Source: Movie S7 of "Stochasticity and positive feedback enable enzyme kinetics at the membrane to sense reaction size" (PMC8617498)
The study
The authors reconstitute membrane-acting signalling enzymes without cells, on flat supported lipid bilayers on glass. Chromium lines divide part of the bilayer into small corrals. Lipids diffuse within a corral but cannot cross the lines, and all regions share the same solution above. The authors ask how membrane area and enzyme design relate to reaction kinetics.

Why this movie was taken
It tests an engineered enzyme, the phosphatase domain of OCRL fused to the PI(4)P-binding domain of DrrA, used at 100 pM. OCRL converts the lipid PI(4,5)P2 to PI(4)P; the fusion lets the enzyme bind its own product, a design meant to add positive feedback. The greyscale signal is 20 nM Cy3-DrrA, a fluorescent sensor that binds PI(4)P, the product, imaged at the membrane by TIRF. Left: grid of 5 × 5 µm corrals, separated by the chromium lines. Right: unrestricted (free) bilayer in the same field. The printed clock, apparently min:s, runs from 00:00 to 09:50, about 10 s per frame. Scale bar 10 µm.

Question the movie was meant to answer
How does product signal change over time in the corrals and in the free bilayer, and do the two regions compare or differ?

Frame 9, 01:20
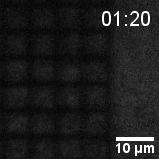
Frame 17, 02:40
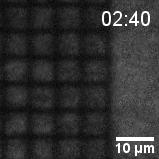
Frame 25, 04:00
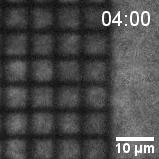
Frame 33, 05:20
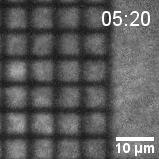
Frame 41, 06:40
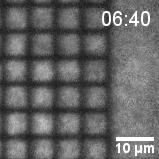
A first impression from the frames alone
The same membrane reaction runs later when lipids are confined to 25 µm² corrals, although both regions share one solution. Seen: Cy3-DrrA follows an S-shaped rise in both regions. By the notes' measurements the free bilayer reaches half signal near 02:45 and stops near 04:30; the corrals reach half near 03:40 and stop near 06:15, at a similar final signal. The free membrane stalls while every corral still climbs, which a fixed brightness difference cannot produce. Inference: an enzyme that docks on its own product makes reaction speed depend on connected membrane area, because product made by one enzyme retains others and a docked enzyme reaches fresh substrate only within its own connected area. Area sensing could thus be a property of the enzyme's design, with no curvature or cytoskeletal input.

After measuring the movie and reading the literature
Self-recruiting enzyme runs later in small membrane corrals
In this movie an enzyme engineered to stick to its own product converts a large continuous membrane about a minute sooner than it converts each of 23 measured 5 µm membrane squares under the same solution, which is what the source paper set out to show and plots.

Untested first: this movie has one corral size, no product-blind fusion and no dose-matched control, so it shows a delay, not its cause.

An enzyme that binds its own product should recruit more of itself as it works. The movie asks whether that depends on connected membrane area. The first reader read the timing correctly. The free bilayer reaches half signal at 165 s and the corrals at 223 s; the free bilayer stops near 270 s while 23 of 23 corrals are still rising. Plateau brightness does not predict timing.

The change is a step at the chromium line. Free membrane is equally early out to 12 µm from it, and corrals in all four columns are late, the outermost by only 6-8 s less. A gradient in the shared solution should be far broader.

Other movies act as controls. No clear lag appears in 3 of 3 no-feedback reactions (OCRL, PTEN on PI(3,4)P2, PTEN without its product-binding domain). Lag appears in 2 of 2 other feedback enzymes, twofold for PIP5K but only 10% for PTEN-DrrA, where it reverses at 90% of signal because the free signal creeps. So among these six movies, lag goes with feedback. Doses were not matched: bare OCRL was used at 500 times the fusion's concentration. The paper also reports that SOScat has feedback but no size effect, so feedback is not sufficient.

None of this is new. Figure 3D plots this reaction, Fig. S2F shows replicates and single corrals, and the text states feedback and size dependence. The paper attributes the slowing to discrete enzyme numbers blunting feedback; the reader's limited search area is untested.

One side point. Corrals are 35% late but differ from one another by only about 3.5%, and 16 of 16 sampled start below the free rate. In simple copy-number simulations, all 48 settings with a similar lag and at least 3-fold acceleration scattered by 22.6% or more. Without the acceleration requirement, low scatter was possible, and PIP5K and PTEN-DrrA corrals do scatter widely. The authors concede that their simple simulations scatter too much and add catalysis from solution. A steady barrier effect may contribute in this movie, but my model is non-spatial and coarse, so this is inference. Corrals of equal area and different perimeter would test it.

Verdict: observation confirmed; interpretation partly supported (feedback association yes, search-area mechanism untested); already the source paper's stated result.

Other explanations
1. Brightness, plateau or background artefact: under 0.02. Free stops while 23/23 corrals rise; half-time independent of plateau; no lag with OCRL in the same format.
2. Solution-phase enzyme depletion or mixing gradient: about 0.07. Should blur over tens of µm, but the step is complete within about 5 µm. For it: lagging reactions were mostly run at lower doses, and the outermost corral column is 6-8 s early.
3. Deterministic chromium-edge effect, for example loss of docked enzyme at barriers: about 0.2, may coexist with feedback. For: uniform lag and halved early slope. Against: no slowing of free bilayer beside its border and rims not later than centres, though fast lipid diffusion could hide both.
4. Different membrane quality or lipid density in corrals: about 0.05. OCRL and PTEN are not slowed; different chips.
5. Corrals slow any enzyme: not supported, 0 of 3 no-feedback movies show it.

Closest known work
PMC8617498 (opened, nearest): same experiment, same claim. The only difference is the cause: the paper names copy-number stochasticity, the reader adds limited search area. Nothing in the finding as worded is left as new; only the spread-versus-lag comparison in novel_case is mine.
PMC9470164 (opened, passages): PIP5K in 5x5 µm corrals; trajectory variation is strengthened by dimerisation, a monomer mutant shows little heterogeneity. DrrA-OCRL is the opposing enzyme; the passages read give no free-vs-corral lag for it alone.
PMC4687633 (opened, passages): theory, confinement size sensed through protein clustering; different mechanism.
Hansen et al. PNAS 2019: known only through citations; my search did not return it; not opened.

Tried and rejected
- Brightness offset, saturation, repeated frames, plateau-dependent timing: none.
- Gradient next to the free border, centre-rim difference: none beyond 3 s; outer corral column 6-8 s early, small against the 58 s lag.
- First simulation grid invalid: reactions cut off at 900 s gave false small spreads. A check (768 uncensored settings): lag of at least 30% always had spread of at least 36%.
- Basal catalysis from solution allowed large lag with small spread, which went against the novel case; with the observed acceleration also required, no setting qualified.

